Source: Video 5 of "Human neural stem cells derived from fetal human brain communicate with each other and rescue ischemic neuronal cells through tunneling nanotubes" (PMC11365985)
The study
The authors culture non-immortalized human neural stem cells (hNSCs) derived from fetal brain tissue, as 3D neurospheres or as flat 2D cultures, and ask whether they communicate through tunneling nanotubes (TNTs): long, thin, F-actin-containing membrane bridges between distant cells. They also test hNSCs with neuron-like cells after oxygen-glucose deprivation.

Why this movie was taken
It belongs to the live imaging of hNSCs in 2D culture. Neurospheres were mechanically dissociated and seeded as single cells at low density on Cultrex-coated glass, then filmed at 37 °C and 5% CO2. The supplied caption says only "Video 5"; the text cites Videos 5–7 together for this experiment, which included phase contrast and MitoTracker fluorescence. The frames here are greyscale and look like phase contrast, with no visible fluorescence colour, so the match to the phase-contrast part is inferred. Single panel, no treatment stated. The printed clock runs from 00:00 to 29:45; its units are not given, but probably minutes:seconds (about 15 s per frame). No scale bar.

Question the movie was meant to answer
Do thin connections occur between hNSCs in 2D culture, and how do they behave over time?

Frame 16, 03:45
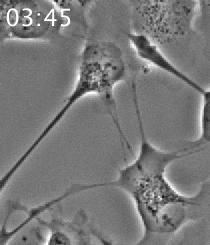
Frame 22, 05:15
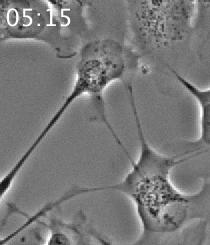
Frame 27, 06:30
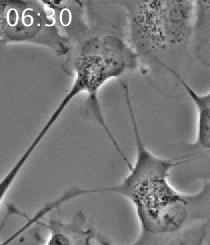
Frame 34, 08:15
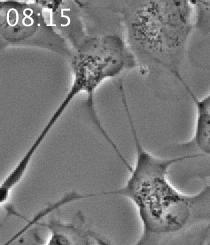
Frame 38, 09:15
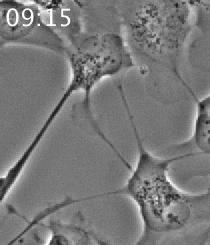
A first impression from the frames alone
The thin bridge matures into a broad branch and merges with the older thick process into one stalk, while that process stops growing and shortens. Seen: at the start, bridge and thick process leave the upper cell body as separate roots. Repeated veils flare from the bridge, then from about 15:45 a web fills the angle between the two, and the fork moves away from the body along a shared stalk. By 22:30-29:45 the bridge is one wide arm of this fork, while the thick process has thinned, kinked at the web's edge and ends in a dense club. Inference: the nanotube-like link may serve as a pioneer track that the cell turns into a new main process, a change of polarity resembling the branched leading processes known in migrating neurons. The link's fate would then be growth, not only breakage or cargo exchange. Ordinary lamellar spreading that happens to cover the strand is the alternative.

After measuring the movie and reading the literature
Sheet on thin bridge draws two processes together
In one filmed human neural stem cell, a thin membrane sheet grew on a fine cell-to-cell strand, the gap to a neighbouring thick process closed, and both came to share one stalk; the strand below stayed thin for most of the film, and nothing shows that it became a new main process.

The tests that would decide whether a bridge becomes a new main process (labelled microtubules and centrosome, a longer film, many cells) cannot be run on this material. What can be measured speaks mostly against it. This is one event in one cell.

At the start the upper cell has a thick straight process and, beside it, thin strands to the lower cell that soon become one. At frames 16-20 a veil flares from this strand near its upper root and becomes a disc. For a long interval, frames 40-72, the thick process hardly moves. Then the angle between process and strand fills, from the soma outward, with the disc as its lower border; row by row, the process swings in as the gap closes. The two roots form a single stalk and the junction moves outward at roughly 1.3 um/min, if the clock reads min:s. That is within the range published for zippering axons.

I therefore read it as lamellipodial filling plus zippering or tension. That is inference: closure and swinging coincide, but slight movement near the soma precedes visible disc contact, and ordinary spreading of the cell into the crotch could do much of the work.

The first reader's further claims do not hold. Below the web the strand stays 2.0-3.25 px wide through frame 104 and thickens only at frames 112-119; much of the pale area beside it belongs to a lamella continuous with another cell. Whether the thick process stopped growing cannot be known, since its tip is out of frame until about frame 89; later it withdraws some 4 um.

Videos 6 and 7 show the same event with MitoTracker. The upper cell's strong signal stays in the stalk and old process. Two mitochondria in the strand come from the lower-cell side and do not reach the soma by the end, while an early bead at the strand's upper end does join it. The soma moves away from the web. No switch of polarity is seen.

Fig. 4B prints this same field, with arrows on a mitochondrion; the passages searched do not mention the web or merging, nor do Fig. 2 or Supplementary Fig. 1. The one other field opened shows no repeat in sampled frames. Sheets overrunning or invading thin protrusions, and processes zippering, are known. What remains new is only their combination on an intercellular strand, seen once.

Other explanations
(a) Pioneer track for a new main process. For: the web starts on the bridge and lasts to the end; late thickening at frames 112-119. Against: strand thin until about frame 104, soma moves away, mitochondria keep to the old process. Decisive tests (microtubules, centrosome, longer film, many cells) cannot be run. About 0.07.
(b) Ordinary lamellipodial spreading from the cell that fills the crotch, the strand being incidental. For: closure begins at the soma side, neighbouring cells spread too, the process flattens. Against: the disc is on the strand from frames 16-20, about 50 frames before the crotch fills. About 0.24, and probably a contributor anyway.
(c) Upward soma movement alone merges the roots. Against: most of it precedes frame 73, while the process was nearly still. About 0.03.
(d) Focus, drift or splice artefact: same event in Videos 5-7 and Fig. 4B. About 0.01.
Ownership of the disc (upper cell, or the end of a lower-cell process) is unresolved.

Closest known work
PMC5478281 (opened by passages), nearest for the merging: axon shafts zipper at 0.3-2 um/min under tension and adhesion. Same: two processes join from a moving vertex. Differs: axons, no cell bridge, no lamellipodial disc on a strand first.
PMC8714070 (opened by passages), nearest for the sheet: neuronal branches start from filopodia, lamellipodia or filopodia invaded by lamellipodia; lamellipodial ones often collapse. Differs: no intercellular bridge, no merging.
PMC4167701 (opened by passages): advancing lamellipodia overrun filopodium shafts, whose adhesions mature and join the lamellum in fibroblasts. Same: sheet takes in a thin protrusion. Differs: free filopodia at a cell edge.
PMC4805541 and PMC7642122: abstract openings only.
PMC11365985: source.
Left as new: only the combination, one bridge between stem cells bearing a sheet and then joining a neighbouring process.

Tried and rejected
My first wording, that disc contact triggers the swing, was narrowed: row-by-row gap closure shows the crotch filling from the soma side and some drift before contact. A second pale disc, around the other, broken strand at frames 60-70, was checked as a possible repeat: it is continuous with the right-hand cell's lamella, though a small veil left of that strand at about frames 58-64 is ambiguous, so it is not counted. Automated tip tracking failed where the mito signal breaks. Row-wise bridge width at y=150-172 jumped to other edges and was replaced by perpendicular profiles. Automatic fork-apex detection was noisy. MitoTracker background (web median 0-2, right of strand 0-8, right-cell lamella 6-29) does not settle ownership, the display being clipped. Searches for nanotubes that bear lamellipodia or zip found no direct match, weak evidence of absence.

